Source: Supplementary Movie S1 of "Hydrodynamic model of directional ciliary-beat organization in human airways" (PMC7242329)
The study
The authors use human bronchial epithelium, reconstituted in vitro from primary cells and grown at the air-liquid interface (commercial MucilAir cultures, 6 mm wells), together with a two-dimensional flow model, to ask how ciliary beat directions and the overlying mucus relate to each other.

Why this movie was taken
It records the mucus lying above the beating cilia, in the same field where beat directions were mapped at two times 24 h apart; which of the two times it belongs to is not stated. The mucus had not been washed off. Bright field, inverted microscope, x20 objective, 37 °C; no fluorescent marker is mentioned, so grey levels are only transmitted light. Left panel: the movie, played 150 times faster than real time. Right panel: a still image, the standard deviation projection of 20 frames of the mucus movie, where brighter pixels changed more over time. No clock is printed and the frame interval is not given. Scale bars 20 µm.

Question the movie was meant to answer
What does the mucus above the cilia do over time in this field, and is there any direction to it?

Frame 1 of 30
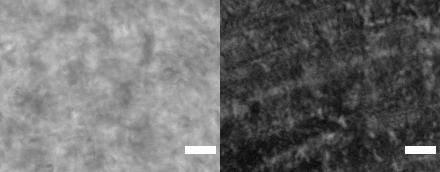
This is a human bronchial epithelium rebuilt from primary cells, where ciliated cells stand among mucus-secreting goblet cells, with basal cells beneath. In airway epithelium generally, each ciliated cell carries a couple of hundred motile cilia. Dynein drives them at around ten beats per second in a thin periciliary liquid, and their tips push a gel of secreted mucins (MUC5AC, MUC5B), water, salts and trapped debris. Transport requires neighbouring cells to beat in compatible directions. The experiment asks whether mucus and beat direction are coupled, perhaps with flow helping to align the cilia; at 150 times real time, the movie can report slow mucus transport but not single strokes.

The unwashed mucus lies over the epithelium, and light crosses both, so the patchy shading here may come from uneven mucus or from blurred cells beneath; one frame cannot separate them. One denser elongated clump, about 20 µm long, could be condensed mucin or shed cell material, and may serve as a natural tracer. No cilia or cell borders can be made out. A single frame gives no motion, but the variation map, which pools 20 frames, shows roughly parallel oblique streaks. Mucus features therefore probably travel along a shared axis, though the map cannot tell which way, or how fast.

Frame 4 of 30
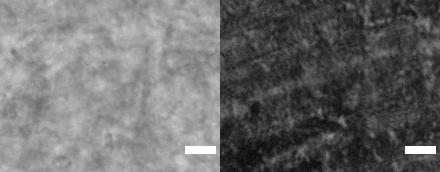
The mucus is being carried across the epithelium in one direction. Separate inclusions, including a small ring-shaped body just entering the field, a speck near the upstream edge, the elongated clump and the dark patch below it, each advance roughly 4 µm per frame toward the upper right, close to the axis of the streaks in the variation map. This gives that axis a direction. Similar steps in well-separated places suggest a cohesive gel, probably held together by entangled mucins and driven by many cilia whose strokes add up to a net push, although the cilia are not seen and are not proven as the motor.

Not everything moves. Much of the broad shading, including a dark area near the downstream edge, stays where it was, so the mucus is sliding over something fixed, probably the epithelium blurred by defocus. This argues against stage drift, which would carry both together. The elongated clump fades and loses its outline but keeps its steps, so it is more likely tilting or leaving the focal plane than falling apart. Without the frame interval, a true speed cannot be given.

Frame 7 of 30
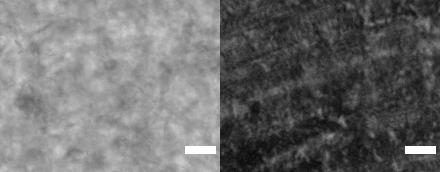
The mucus keeps travelling toward the upper right at the same pace, so the transport is sustained. The ring-shaped body, the speck from the upstream edge and the elongated clump each advance about 11-13 µm over these three frames, although they lie 70 µm or more apart. Such similar steps fit a gel that moves almost as one sheet, with little shear between its parts. Cilia beneath probably provide a steady average push, but their strokes remain unseen.

Material also changes its visibility along the way. The ring sharpens briefly, then fades to an arc, and a small round body comes into view mid-field. The gel is probably several micrometres thick and uneven, so inclusions tilt or move through the focal plane. Near the upstream edge, a dark inclusion that entered with the flow slides onto a dark patch that has been there since the first frame, and the two together look compact and dense. This is overlap of moving mucus with fixed shading, so it is no sign that mucin is condensing.

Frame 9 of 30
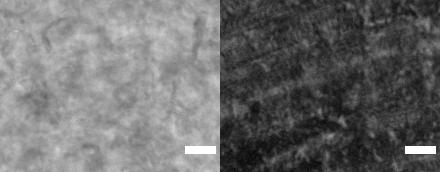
The epithelium keeps its mucus moving the same way, with no pause or reversal. The arc of the ring-shaped body, the dark inclusion near the upstream edge and the elongated clump each advance about 8-10 µm in two steps, so distant parts of the gel share nearly one speed. Their courses differ slightly: the clump, now near the downstream edge, has been travelling on a shallower course than the inclusions upstream. The stream may bend gently as it crosses the field.

The dark inclusion is moving off the fixed patch it overlapped, so the pair now looks like a looser cluster; nothing need have dispersed. The speck that entered upstream sharpens into a hook, and the elongated clump present since the first frame becomes distinct again, about 25 µm long and lying across the direction of travel. It had kept moving while blurred, so it came back into focus rather than forming. These could be mucin strands or folds, tilting as they ride; focus changes alone could produce the same appearance. The small round mid-field body is lost, probably from focus.

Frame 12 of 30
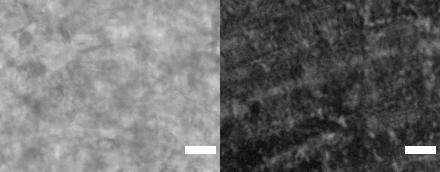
The epithelium keeps clearing its mucus toward the upper right without pausing. The ring-shaped body, still seen mostly as an arc, the hook and the dark inclusion each advance about 11-13 µm in three steps, so the gel still moves as a nearly coherent sheet. The elongated clump near the downstream edge keeps its pace and passes out of view: transport is now exporting material from this field.

The upstream dark cluster separates into its two layers: the inclusion moves on with the mucus and looks like a faint wisp, while the broad shading behind it stays where it was. The shading is therefore probably epithelium seen through the gel, or material clinging to it, and the inclusion is not breaking up.

A rounded body about 9-11 µm across sharpens upstream as it advances. Its size would suit a shed epithelial cell or a mucin globule, probably coming into focus while carried along.

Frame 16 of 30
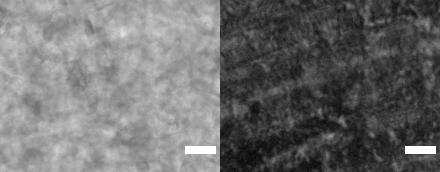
The epithelium keeps carrying its mucus toward the upper right, past material that stays fixed below. A two-lobed dark patch near the upstream edge stays in place to within about 2 µm, while the rounded body, the hook and the dark inclusion each advance about 16-17 µm, in steps near 4 µm. The patch is probably epithelium seen through the mucus, or material attached to its surface.

The ring-shaped body, farther down the field, sharpens into a bright-centred ring and then loses its outline by frame 16. Its centre advances only about 13 µm, but its outline is changing from frame to frame, probably because it is rolling or tilting, so this need not be slower mucus.

The dark inclusion now shows two adjoining rounded outlines and then a granular texture while it moves with the flow. It is probably a clump of shed cells or debris held in mucin, tilting or shifting focus. Disintegration is not shown.

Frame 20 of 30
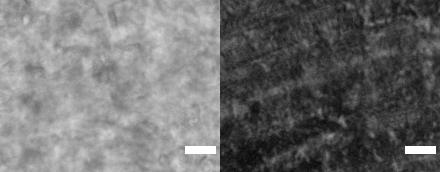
The mucus is still advancing to the upper right at an almost unchanged pace, so the push on it stays steady. The hook travels about 16 µm in four similar steps, and the granular clump below it, the rounded body behind it and the ring-shaped body far down the field each cover about 15 µm. The ring regains its outline on the way, so its loss was optical and it was carried on intact. All of them move relative to the dark patch near the upstream edge, which stays essentially in place, supporting the view that this patch belongs to the epithelium or clings to it.

A small refractile body follows in from the upstream edge at nearly the hook's speed, so new mucus continues to replace what leaves. What drives that supply lies outside this field.

The clump contracts to a compact outline roughly 10 µm across, then broadens to about 15 µm. This reversal favours tilting, focal change or overlap with fixed shading over loss of material. Fine strands also become visible beside it, probably mucin threads or folds brought into focus, although new secretion cannot be distinguished here.

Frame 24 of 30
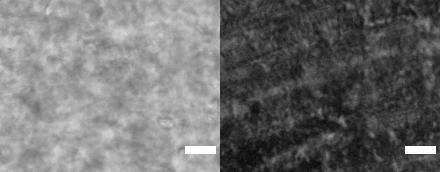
The mucus keeps advancing toward the upper right as one coherent sheet. The refractile body, the hook and the granular clump each cover about 15-16 µm in four steps. The ring-shaped body, now the bright-rimmed rounded body about 9 µm across far down the field, covers about 13 µm on a shallower course. This is not shearing: the hook and ring have stayed about 74 µm apart since frame 4, while the line joining them has turned clockwise by about 8 degrees. The gel therefore turns almost rigidly about a point well outside the field, so parts nearer that point move more slowly. In other human bronchial cultures, cilia drive mucus swirls that rotate like a rigid body (PMC5799192), and this may be a small arc of one.

The granular clump loses contrast and the fine strands near it fade, yet the clump keeps pace with the hook. Pale patches around it stay put, as does the dark upstream patch, so fixed epithelium probably shows through and masks the clump's motion. The ring's brighter rim would suit a shed cell or mucin globule coming into focus.

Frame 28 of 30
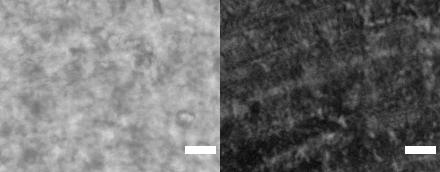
The epithelium still carries its mucus toward the upper right without a pause, and the sheet keeps turning gently as it goes. The rounded body that began as the ring advances about 13 µm in four steps, on its slower and shallower path. The hook, seen now as a slender dark body, moves about 3.7 µm per frame and starts to leave the field. The distance between the two has hardly changed in 24 frames, so their different speeds suit near-rigid rotation, and do not need local differences in ciliary push or riding depth. The upstream dark patch stays put, as expected of epithelium beneath.

Farther up the field, the granular clump, about 10-15 µm across, gains contrast as it advances about 15 µm, so it had blurred without stalling. It is probably debris or shed cells in mucin coming back into focus. Ring outlines beside it appear too briefly to track, so aggregation or fresh secretion is not shown. Each part of the field now passes mucus somewhat more slowly than at the start, about 3.4 against 4.0 µm per frame, if frames are evenly spaced; what weakens the transport is not visible.

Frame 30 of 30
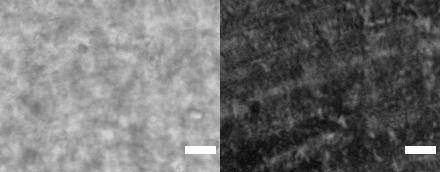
The epithelium carries its mucus toward the upper right to the last frame, with no pause or reversal. The rounded body near the downstream edge covers about 6-7 µm in two steps, its recent pace, while its rim changes to a bright bar, probably by tilting or leaving focus. Upstream, a small dark body that has ridden in from the edge moves about 6-7 µm, and the granular clump about 7 µm, fading while still advancing, so dispersal is not shown. With the dark upstream patch still in place, moving mucus again slides over probably fixed epithelium. The hook is leaving at the field edge.

Overall, the mucus keeps one direction, along the variation map's streaks, but its course bends slightly clockwise and its inclusions keep their spacing: it moves as a nearly rigid sheet, perhaps part of a larger swirl whose centre lies outside this field. Its pace falls modestly during the recording. Many cilia with compatible beat directions probably sustain the transport, as a viscoelastic gel shares their push. Whether that flow also aligns the cilia needs the paired beat maps; this movie cannot tell.

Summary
In airway epithelium generally, dynein-driven cilia beat in a thin liquid layer and push an overlying mucin gel; many compatible strokes sum to steady transport. Here the cilia are hidden, but their probable product is visible. From the first frames, inclusions in the mucus travel toward the upper right, and this continues to frame 30 without pause or reversal. The pace is about 4.0 µm per frame early and 3.4 late; the frame interval is unknown, so real speed is too.

The same few bodies can be followed for most of the movie. A ring-shaped body enters at frame 1 and is the bright-rimmed rounded body of frames 24-30, having crossed about 100 µm. A speck entering near frame 2 becomes the hook and leaves around frame 30. A dark inclusion entering near frame 3 becomes the granular clump still present at the end. They sharpen and fade, most likely by tilting or changing focus, while new material enters upstream and older material leaves. Much of the broad shading, including the dark patch near the upstream edge, stays fixed and is probably epithelium beneath.

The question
The movie answers clearly for direction: the mucus moves continuously one way, along the oblique axis of the variation map, past stationary shading, which excludes stage drift. Its course is not quite straight: it climbs at about 24 degrees upstream and about 14 degrees downstream. Hook and ring stay about 74 µm apart from frame 4 to frame 28 while the line between them turns clockwise by about 9 degrees. The gel therefore moves as a nearly rigid, slowly turning sheet, with little shear.

It answers only partly for speed and depth, which are missing in real units. It does not show that cilia drive the flow, that beat direction matches it, or that flow aligns cilia. Those need the beat maps.

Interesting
First, the gel turns by about 0.3-0.4 degrees per frame, which would put the centre of rotation roughly 0.5-0.7 mm away. Human bronchial cultures can carry mucus in swirls that rotate like a rigid body, driven by circularly ordered beating (PMC5799192), so this field may be a small arc of one. I am confident of the bend and the constant spacing, less so of the centre, which is extrapolated from a field about 140 µm wide. Tiled imaging of the whole insert would test it.

Second, the transport slows by roughly 10-15% in every part of the field, if frames are evenly spaced. Falling beat frequency, drying or stiffening mucus, or a change elsewhere in a connected gel could each do this; I have no basis to choose. Recording beat frequency and mucus speed together would help, and reversibly slowing the cilia would test whether they are the motor.

Third, several carried bodies measure about 9-11 µm and change outline while keeping pace with the rest. They may be shed cells or mucin globules, rolling within the gel or only shifting focus; dead cells and fragments embedded in mucus are reported in similar cultures (PMC5799192). I have low confidence in their identity. Nuclear dye with MUC5AC and MUC5B staining, plus focal stacks, would tell.

